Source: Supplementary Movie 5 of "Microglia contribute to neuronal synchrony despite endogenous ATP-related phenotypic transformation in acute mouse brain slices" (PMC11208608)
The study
The authors cut acute brain slices from mice and follow microglia, extracellular ATP, synapses and network activity over the hours after cutting.

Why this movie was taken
To record extracellular ATP at different times after cutting. The slices come from adult male mice (about P70) in which VGluT1-positive (glutamatergic) neurons express the fluorescent ATP sensor GRAB-ATP; no drug treatment is stated for this movie. The sensor is shown in greyscale and is brighter when extracellular ATP is higher. Two-photon imaging, 920 nm excitation, field 256 × 128 µm. Layout: left column hippocampus (CA3 region), right column cortex (layer two); five rows labelled 0-1h, 1-2h, 2-3h, 3-4h and 4-5h after cutting. By the methods, a new slice was imaged each hour, so rows are different slices, not one field followed over time. All panels play together; the printed clock runs 00:00 to 10:20 (read as min:s), about 4 s per movie frame (acquired at 0.5 frame/s). Scale bar 20 µm.

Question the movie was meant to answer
How does the extracellular ATP signal behave in space and time within each recording, and does it differ between the two regions or with time since cutting?

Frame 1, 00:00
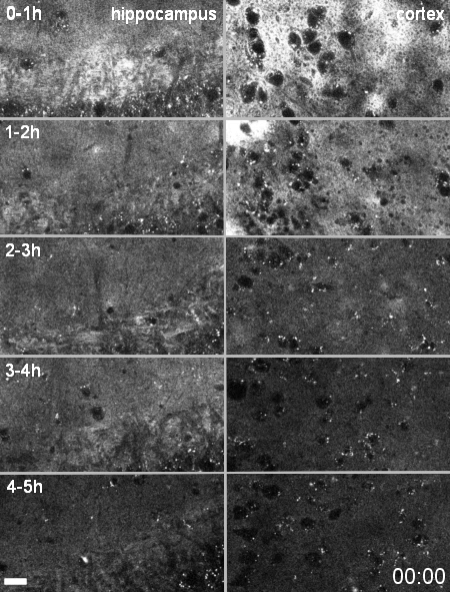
Glutamatergic neurons here carry the GRAB-ATP sensor on their surface, so the mesh of dendrites and axons reports ATP in the narrow space around it, while cell bodies stand out as dark profiles. In CA3 the dark, punctate band along one edge is probably the pyramidal cell layer, with neuropil beside it; in layer two of cortex, somata are scattered through the neuropil. The bright specks clustered around somata are probably lipofuscin or internalised sensor rather than ATP release.

In other work, cells hold millimolar ATP but ectonucleotidases keep it very low outside. Cutting tears membranes and stresses neurons and glia, which can release ATP through damaged membranes, channels or vesicles, and microglia sense it through purinergic receptors such as P2Y12. The recordings ask whether release is steady or episodic, and how it varies with region and time since cutting.

At this moment the cortical neuropil is brightest and patchy in the 0-1h slice, and the 1-2h slice has intense, sharply local patches at one side, suggesting release already under way. Later cortical slices are dim and even. CA3 varies less, with a diffuse glow near the cell layer at 0-1h. Because slices differ and expression may too, resting brightness alone cannot rank ATP levels; changes within each recording will be more telling.

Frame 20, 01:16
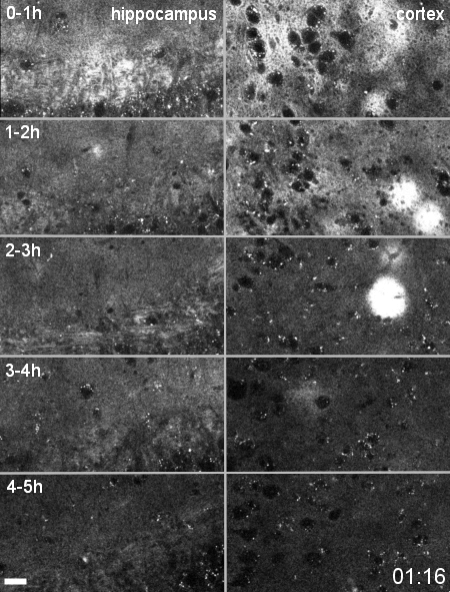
Cortical tissue is releasing ATP in discrete local bursts. In the 1-2h slice the initial patch fades over about 40 s, then two flashes appear by 00:48, one beside a cluster of somata. That one is still bright at 01:04, when the other has lost about half its rise, and by 01:12 two more have appeared, one close to an earlier site. The 2-3h slice, quiet at 01:04, has an intense, nearly circular flash tens of micrometres wide by 01:16, with a weaker one beside it. The 3-4h slice fires a strong flash against a soma at 01:08, already more than half gone by 01:16, and the 4-5h slice a small one near somata at 00:04.

The round outline suggests ATP spreading from a compact source through extracellular space, with diffusion and ectonucleotidases probably clearing it. Neurons carry the sensor, so a flash does not identify the releasing cell: astrocytes, neurons or a rupturing process are all possible. In the 0-1h cortex, one patch persists while others wax and wane, consistent with sustained or repeated release.

CA3 releases ATP too: at 0-1h the neuropil away from the cell layer flashes abruptly at 00:24 and fades over about 30 s, and a compact glow at 1-2h holds throughout. The dim resting signal in the later cortical slices clearly did not mean that release had stopped.

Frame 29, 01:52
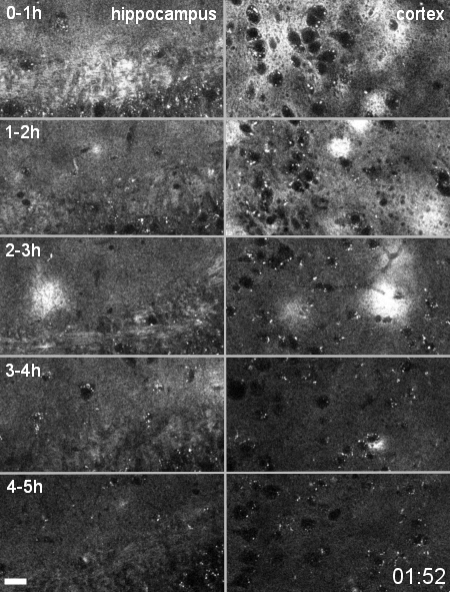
CA3 can also sustain ATP release. In the 2-3h slice a burst in the neuropil is clear by 01:24, builds until 01:36 and is only slightly dimmer at 01:52. In the 3-4h slice a smaller one is bright at 01:28 and largely gone by 01:36. At 4-5h a weak glow rises by 01:20 and still holds at 01:52, so even this slice leaks a little ATP.

Cortical bursts show a fast rise and slower decay. In the 2-3h slice a new site is barely visible at 01:20, intense by 01:24 and nearly faded by 01:52. Its large neighbour widens to roughly 60 µm while its edge softens, as expected if released ATP spreads by diffusion and is cleared, probably partly by ectonucleotidases; its core stays at the display's ceiling until about 01:44, which hides how long release itself lasted. A dark branching structure, probably a capillary without sensor, crosses the glow beside it.

In the 1-2h cortex the earlier pair fades as flashes start elsewhere, and the 3-4h cortex fires twice beside the same group of somata, briefly at 01:24 and more strongly by 01:52. New bursts arise at separate sites, arguing against one travelling wave. The 4-5h cortex shows nothing strong.

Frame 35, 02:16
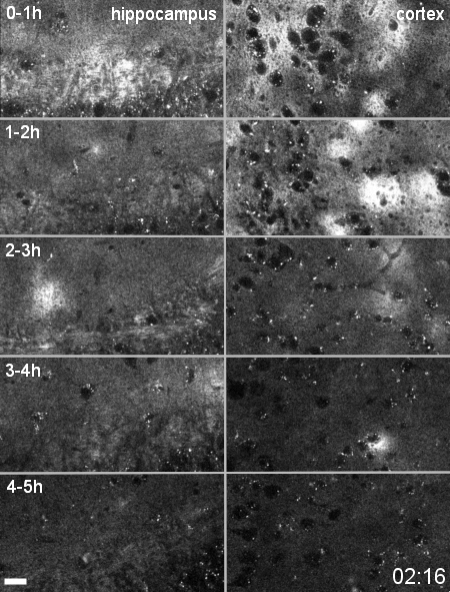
Cortical tissue goes on releasing ATP from new sites, and the bursts differ in how long release seems to last. In the 1-2h slice a flash ignites at 02:00 beside a large dark profile. By 02:04 a second has started roughly 40 µm away, with dimmer neuropil between them, so it has its own source rather than being the edge of the first. The first could have triggered it, since ATP can evoke ATP release from astrocytes in other work, but chance overlap is equally possible. Both expand within about 8 s; the first is already fading at 02:16 while the second holds.

In the 2-3h cortex a small burst peaks at 02:00 and has lost about 70% of its rise by 02:16, while the large earlier one sinks to a faint halo. By contrast, the perisomatic flash at 3-4h and the CA3 burst at 2-3h are still glowing, the latter nearly a minute after onset. Continued leakage, a larger release or slower clearance could explain this. The 4-5h cortex remains quiet, and the weak CA3 glow there persists for nearly a minute.

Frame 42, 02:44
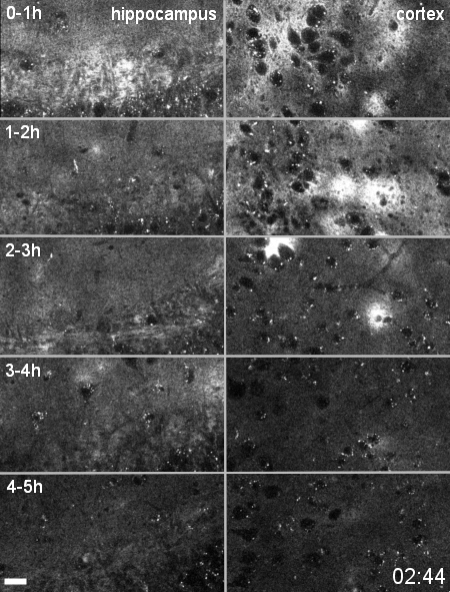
Release in CA3 seems to have stopped after about a minute rather than been slowly cleared. The burst at 2-3h stays bright until 02:24, loses about half its rise by 02:32, then fades more slowly. A plateau with so quick a fall favours continued release, probably leakage or repeated exocytosis, that then ended, although ATP above the sensor's range could also look flat until it dispersed. Two weak glows also arise close together near a soma in the 3-4h CA3.

Cortical tissue keeps recruiting sites and also reuses them. In the 2-3h slice, an intense burst fills the gaps between clustered somata by 02:32, its outline moulded by sensor-free cell bodies; another surrounds small somata by 02:36, near the fading halo. At 1-2h, the burst beside somata at 02:36 starts at the same spot as the 00:44 flash, so this source can release again. A second peak follows within seconds about 30 µm away; it was already visible at 02:36, so it may reflect local triggering or near-coincident release.

The 4-5h cortex fires weakly: ATP rises on both sides of a soma around 02:36–02:40, then fades.

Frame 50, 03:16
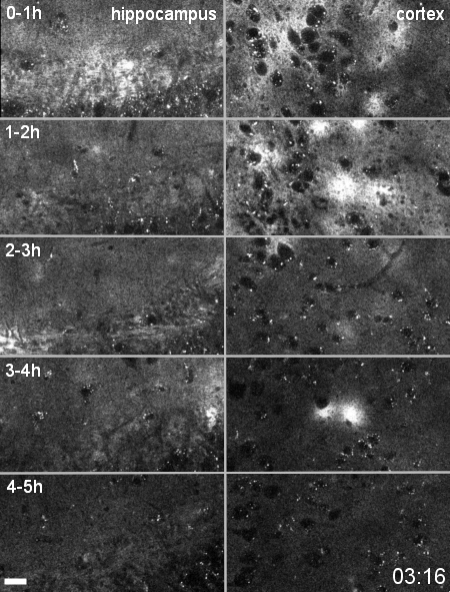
Cortical tissue still has strong release sites at 3-4 h, where an intense burst breaks out in dim neuropil by 02:56 and widens for about 16 s while its centre stays bright. A burst in the 2-3h slice, also new by 02:56, peaks near 03:00 and has lost more than half its rise by 03:12. The same sensor reports both, so its kinetics alone cannot explain the difference; the 3-4h source probably releases for longer or in larger amounts.

By 03:16 a second 3-4h site ignites against a soma about 30 µm from the first. Its separate bright core argues against simple spread, although ATP diffusing from the first site could have triggered it.

CA3 neuropil bordering the cell layer also bursts by 02:56 at 2-3h, then decays over about 15 s. A compact site at 3-4h holds, suggesting continued release.

The 1-2h cortex keeps recruiting sites, including one among somata by 02:48, while 4-5h tissue shows no strong burst.

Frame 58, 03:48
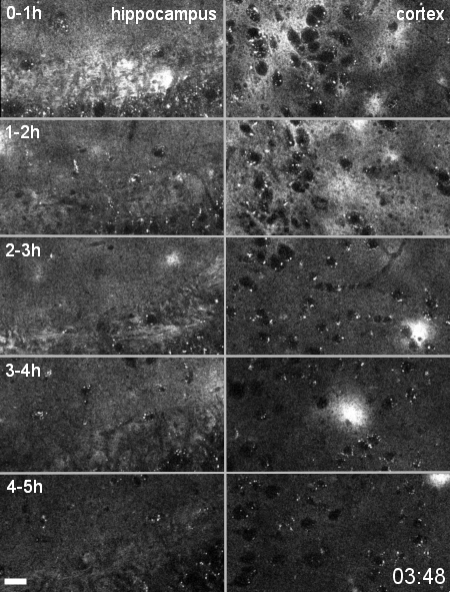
Release duration is probably set at each source: two neighbouring sites in the same 3-4h cortical tissue behave differently. The soma-side burst sinks to a faint halo by 03:32, while the first burst keeps a bright core at 03:48, over 50 s after onset. ATP from both should meet similar diffusion and breakdown, so prolonged leakage or repeated exocytosis explains the second pattern better than regional slow clearance.

The 4-5h cortex can also release strongly. ATP flares beside a soma at 03:28, at the spot that glowed weakly at 02:36, outlining streaky processes, and is nearly gone by 03:36; a stronger flash appears at the field edge by 03:48. One source therefore seems able to release twice, by different amounts. At 2-3h, a burst starting by 03:28 widens around small somata for about 16 s.

In CA3, the compact 3-4h site holds until 03:16, then falls away over about 12 s, suggesting release stopped. A small 2-3h site, brightening since 03:20, holds with little spread, probably fed by weak, continuing release. At 1-2h a burst at the field edge lasts from 03:20, and 0-1h neuropil near the cell layer bursts by 03:44.

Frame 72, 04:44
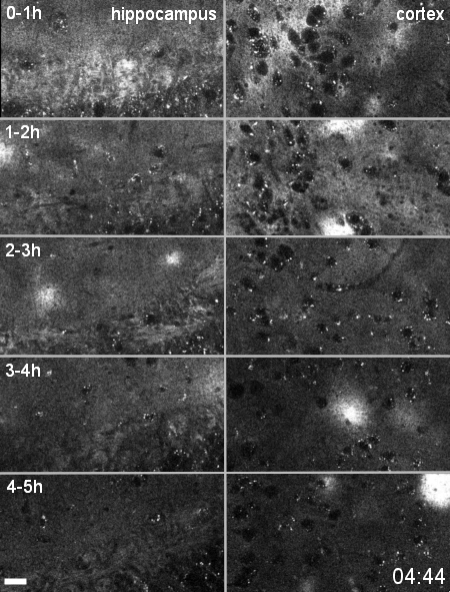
Cortical tissue at 3-4h now shows a source in near steady state: the burst that began by 02:56 keeps its bright core and a halo still about 28 µm across at 04:44, close to its width at 04:00. The core is at the display's ceiling, but the halo is not, so continuing release is probably balanced by diffusion and breakdown; a single pulse should have dispersed. A neighbour 50–60 µm away shows how fast that happens here: it ignites compactly at 04:12, widens by 04:24, has halved by 04:36 and is faint by 04:44.

The 4-5h cortex is far from exhausted. Several small sites fire, including one lasting from 03:56 to about 04:16. The edge burst fades by 04:16, then a larger one erupts in the same corner by 04:44, either from a source that can release again or from a close neighbour.

At 1-2h, a cortical burst beside somata holds from 04:00, while the 2-3h cortex falls quiet after brief flashes. In 2-3h CA3 the small site still glows, over 80 s after onset. A broader burst grows from about 04:20 at the same place as the first CA3 burst of this slice, so a source that stopped nearly two minutes earlier has started again.

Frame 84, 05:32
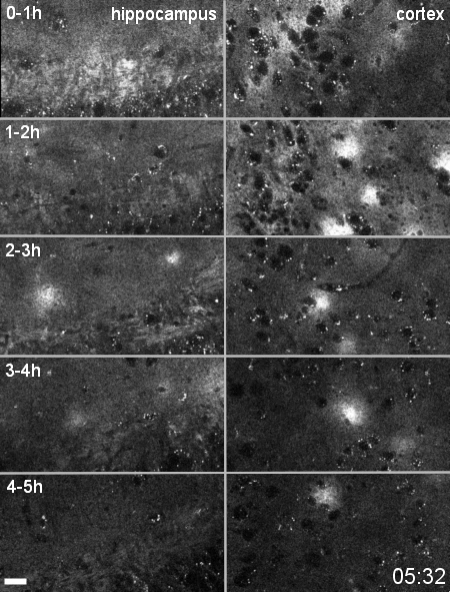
Sources in both regions now sustain release for minutes, while most cortical sites fire and clear in seconds. The 3-4h cortical burst keeps its bright core at 05:32, about 156 s after onset, but its halo has narrowed from about 28 to 22 µm since 04:44, so its release is probably beginning to weaken. A small neighbour that ignites by 05:24 is already a wider, fainter haze 8 s later. In 2-3h CA3 the small site persists past two minutes and the broader one for just over a minute with little spread, again suggesting balanced release and clearance.

The 2-3h cortex ends its lull with an intense burst by 05:08, indented by an adjoining soma. Its halo then shrinks around a bright core, as expected if release weakens but has not stopped.

At 4-5h, the corner burst disperses within about 16–24 s, and at 05:28 a strong flash breaks out close to a site that glowed at 04:44, either the same source or a near neighbour. The 1-2h cortex remains busiest: a burst among clustered somata by 05:00 is fading by 05:24, as others ignite elsewhere, and the edge source active since 04:00 still holds. Two weak sites also rise in 3-4h CA3 by 05:32.

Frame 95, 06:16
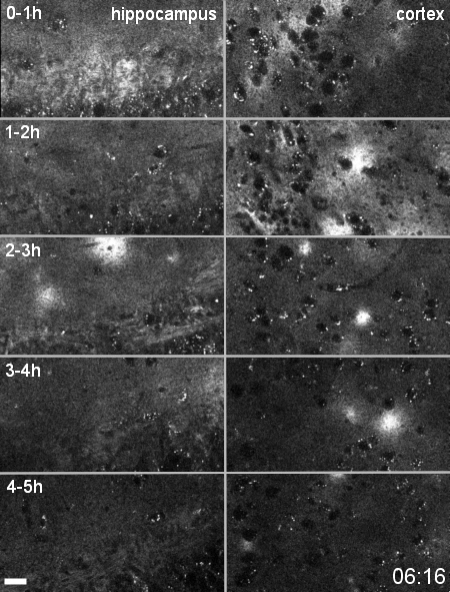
CA3 can release ATP as strongly as cortex: at 2-3h a compact burst starts by 05:52, spreads within about 16 s into a halo about 30 µm wide, and is still intense at 06:16. Dark profiles remain inside it, probably cell bodies or processes lacking sensor. A second, equally bright burst at the field corner at 06:04 has lost half its rise 8 s later, so CA3 shows brief and sustained release side by side. The older small CA3 site dims gradually to under half but still glows, so sustained release can run down as well as stop abruptly. CA3 at 1-2h fires an edge burst at 05:40 that largely clears within about 20 s, and at 3-4h a burst around a small dark profile peaks at 05:40; 4-5h stays quiet.

In 3-4h cortex, the minutes-long source weakens clearly. A new one ignites by 05:48 about 40 µm away and stays bright, so local clearance has not simply become faster; the old source is probably releasing less.

At 1-2h, a soma-side burst persists from 05:44, while a neighbour fades within seconds. A narrow streak brightens near clustered somata by 06:00, perhaps sensor-bearing membrane along a process or vessel exposed to ATP. At 2-3h, one compact site holds over 36 s and another ignites by 06:16. The 4-5h cortex flashes at 05:52.

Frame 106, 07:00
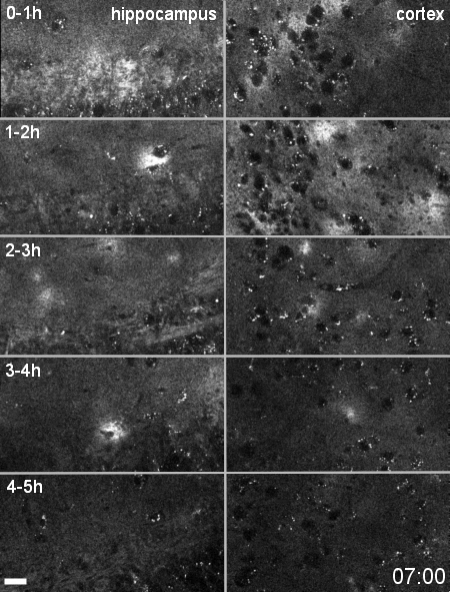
CA3 tissue goes on releasing at several times after cutting. At 1-2h a small burst near the cell layer appears by 06:36, then a much stronger one by 06:48 against a soma. Its glow lies mainly on one side of the sensor-free cell body, so the source is probably off-centre in the neighbouring neuropil. A 3-4h burst, present by 06:52, surrounds a dark irregular profile, possibly an unlabelled cell or process; contact alone does not show that it released the ATP. The strong 2-3h burst runs down slowly, with about half its rise left at 06:52.

In 3-4h cortex, the newer neighbour clears by 06:40 while the old source's core brightens slightly before dimming. Its release therefore fluctuates rather than simply running out, and it still glows about four minutes after onset.

The 1-2h cortex again mixes timescales: its soma-side source stops after about a minute, another holds from 06:24, and a burst at 06:52 is a wider haze 8 s later. The 4-5h cortex fires two small bursts around 06:24–06:32, one at the site that flashed at 05:52, then falls quiet.

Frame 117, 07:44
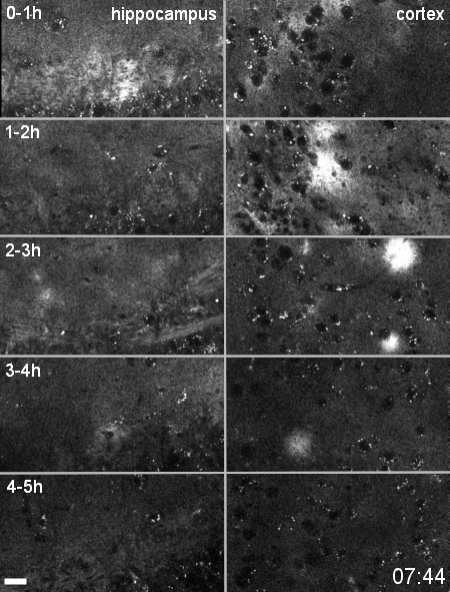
Cortical tissue at 1-2h starts two neighbouring releases that then diverge. By 07:20 two bright cores, about 30 µm apart, flank a soma and soon merge; by 07:44 one core has faded while the other stays intense, so one source probably keeps releasing. A faint spot beside that soma at 07:08 may have been a weaker release from the same place.

At 2-3h, a weak glow at 07:36 becomes an intense round burst by 07:40 and approaches 40 µm wide by 07:44. It is seen in only one sample, so it could be a small initial leak or simply the first moment of the burst. A second burst about 100 µm away is new at 07:44; dim neuropil between them argues against one spreading wave.

The minutes-long 3-4h source has all but gone by 07:16, and a new site there broadens from 07:36 to 07:44. The 4-5h cortex breaks its lull with a burst at 07:16, largely dispersed 12 s later.

In CA3, the 1-2h soma-side burst clears by about 07:28, whereas the 3-4h burst declines more slowly. ATP rises near the 0-1h cell layer by 07:36, while a brief 2-3h burst comes and goes beside the old small site.

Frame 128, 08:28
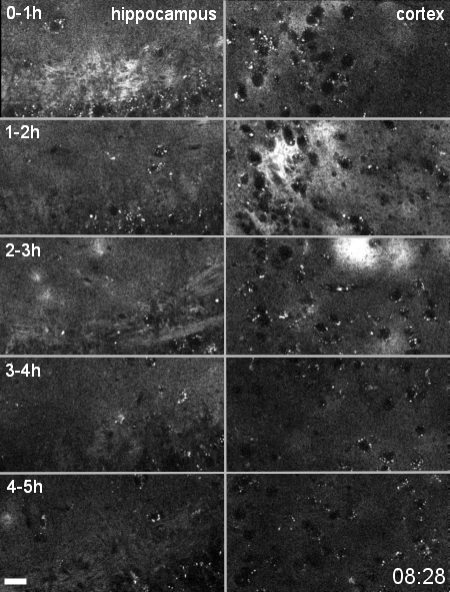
Cortical bursts at 2-3h crowd together without sharing a source. A weak glow appears by 08:04 about 35 µm from the earlier round burst and strengthens only slowly to 08:12. The intense, wide burst that follows at 08:16–08:20 is centred about 20 µm from that glow, so it is probably a different site rather than the same leak growing. The older burst was still bright when both began, so triggering by its ATP is possible but unproven. The other 2-3h burst widens around a soma by 07:52, then fades.

At 1-2h, a compact site appears between clustered somata by 08:00. Within about 8 s ATP fills the gaps between cell bodies and lights up process-like strands, while the long-lived neighbouring release dies away by 08:28. A soma-side 3-4h burst comes and goes within about 20 s.

CA3 at 4-5h releases again, this time more strongly: a glow at the field edge appears by 08:00 and lasts, with rises and dips. At 2-3h, a new small CA3 site holds from about 07:56, while the 0-1h patch near the cell layer dims only slowly.

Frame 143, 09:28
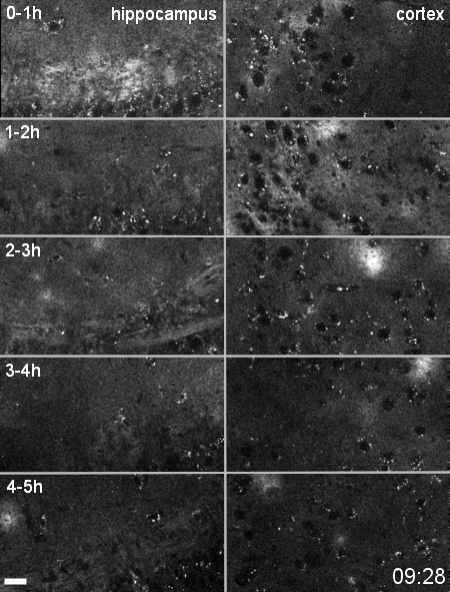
Cortical sources at 2-3h and 3-4h show contrasting lifetimes again. At 3-4h, ATP bursts from a compact site beside a soma by 08:40, widens by 08:48 with the sensor-free cell body indenting its edge, then sinks to a trace by 09:20, as expected when release ends early and ATP disperses. By then another burst has started about 80 µm away, too separate to be simple spread.

At 2-3h the intense burst has dimmed by 08:40, but by 08:44 a core flares about 25 µm away, where the weak glow sat at 08:04–08:12. It holds for over 40 s while the older haze beside it clears, so it is a separate, sustained source that seems to have moved from weak to strong release, perhaps triggered by its neighbour.

In the 1-2h cortex, ATP among the clustered somata stays high for about a minute, then falls between 09:08 and 09:20. A compact burst nearby comes and goes around 09:00, and the source active since 06:24 still glows three minutes on. Two sites appear in the 4-5h cortex by 09:28.

The 4-5h CA3 site fluctuates but strengthens overall, over 80 s after onset. The 2-3h CA3 sites run down, the 0-1h patch persists, and 0-1h neuropil flashes at 09:12 not far from its 00:24 flash.

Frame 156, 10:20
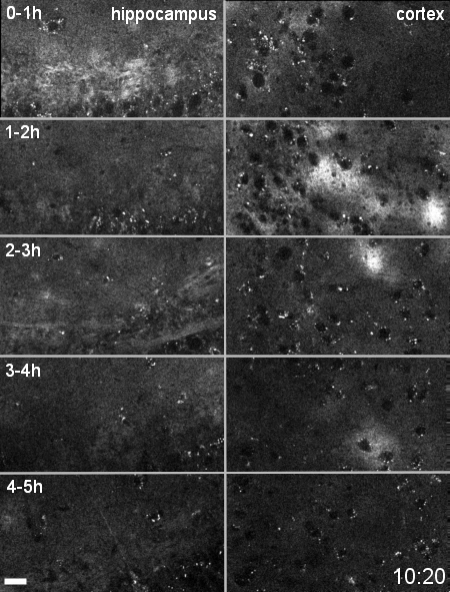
Cortical tissue is still releasing ATP in separate bursts when the recordings end. At 1-2h, a site near the field edge flashes brightly at 09:32 and fades within seconds, then the same spot brightens again by 10:12 and is intense by 10:16, so one source probably releases repeatedly. Nearby, a small site among somata at 10:04 becomes two bright cores about 40 µm apart by 10:08, perhaps local triggering, while the soma-side burst from 09:32 fades slowly.

At 3-4h, ATP surrounds a sensor-free cell body by 09:52, widens and dims within 30 s; that cell could be the source, but so could its neighbours. The 2-3h core persists over 90 s after onset. The 4-5h cortex falls quiet, and its CA3 site stays bright until about 10:00, then drops to about a third of its rise. CA3 at 0-1h fires a new burst in the neuropil at 09:56 that fades over about 20 s.

Overall, both regions release ATP in local bursts lasting seconds to minutes, more often in these cortical fields from the 1-2h slice onward, without an obvious travelling wave. Cortical release still occurs at 4-5h, but different slices cannot establish a trend.

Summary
Glutamatergic neurons carry GRAB-ATP on their surface, so the neuropil reports ATP reaching the narrow space around it. Which cells released the ATP cannot be seen. In both regions, tissue released ATP in local bursts, from compact sites to halos tens of micrometres wide. Most cortical bursts rose within seconds and dispersed within tens of seconds, as diffusion and probably ectonucleotidases cleared the ATP. Others were sustained: a 3-4h cortical source ran from 02:56 to about 07:10, its halo narrowing well before it ended, and a small 2-3h CA3 site lasted from 03:20 to about 07:40, so release probably balanced clearance. Several sites released more than once. The 1-2h cortex fired almost throughout, the 2-3h cortex alternated lulls with intense bursts (02:32, 05:08, 07:44), and the 4-5h cortex fired strongly by 03:48 and 04:44. CA3 burst less often but sometimes as strongly (0-1h, 00:24; 2-3h, 05:52–06:16). The 0-1h cortex began with high, patchy signal that sank to a dim background by 10:20, with few distinct bursts.

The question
The movie answers partly. It clearly shows that ATP rises in discrete, asynchronous bursts at scattered sites, lasting seconds to minutes, with no obvious travelling wave (02:44, 04:44, 07:44). Both regions do this. A rough count of abrupt rises above 70% of background gives about 3, 48, 25, 16 and 17 in cortex from 0-1h to 4-5h, against 5, 8, 7, 8 and 1 in CA3. Cortex is therefore busier in these fields from 1-2h onward but not at 0-1h, where bright background leaves little room for a rise to stand out. Time since cutting remains unresolved: cortex still bursts at 4-5h, and CA3 there shows only weak, lasting glows (01:20–02:24, from 08:00). Starting background is lower in later rows in both regions, but each row is a different slice and sensor expression may vary. A regional difference or time trend therefore needs replicate slices.

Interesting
First, sources can be reused. Bursts recur within a few micrometres of an earlier one in 2-3h CA3 (01:20, 04:20), 1-2h cortex (00:44, 02:36; 09:32, 10:12) and 4-5h cortex (02:36, 03:28; 05:52, 06:28). This favours a surviving source, such as a channel-bearing or secreting cell or a membrane that reseals, over one-off lysis; moderately sure. Test with a membrane-impermeant dye, pannexin or connexin blockers, and astrocyte calcium.

Second, some sources plateau, then end quickly: the first 2-3h CA3 burst held for about a minute and lost half its rise between 02:24 and 02:32. Release that stops could explain this, but low to moderate confidence: ATP above the sensor's range would also look flat, and many cortical cores reach the display's ceiling. Test with unclipped data, a lower-affinity sensor and ectonucleotidase inhibition.

Third, background in the 0-1h cortex falls to about 37% of its start, against 50–81% in the other fields. Bleaching and focal drift are probably shared, so the extra loss may be injury-released ATP clearing; confidence is low because cell profiles here also change. Test with an ATP-insensitive sensor, drift correction and added apyrase.

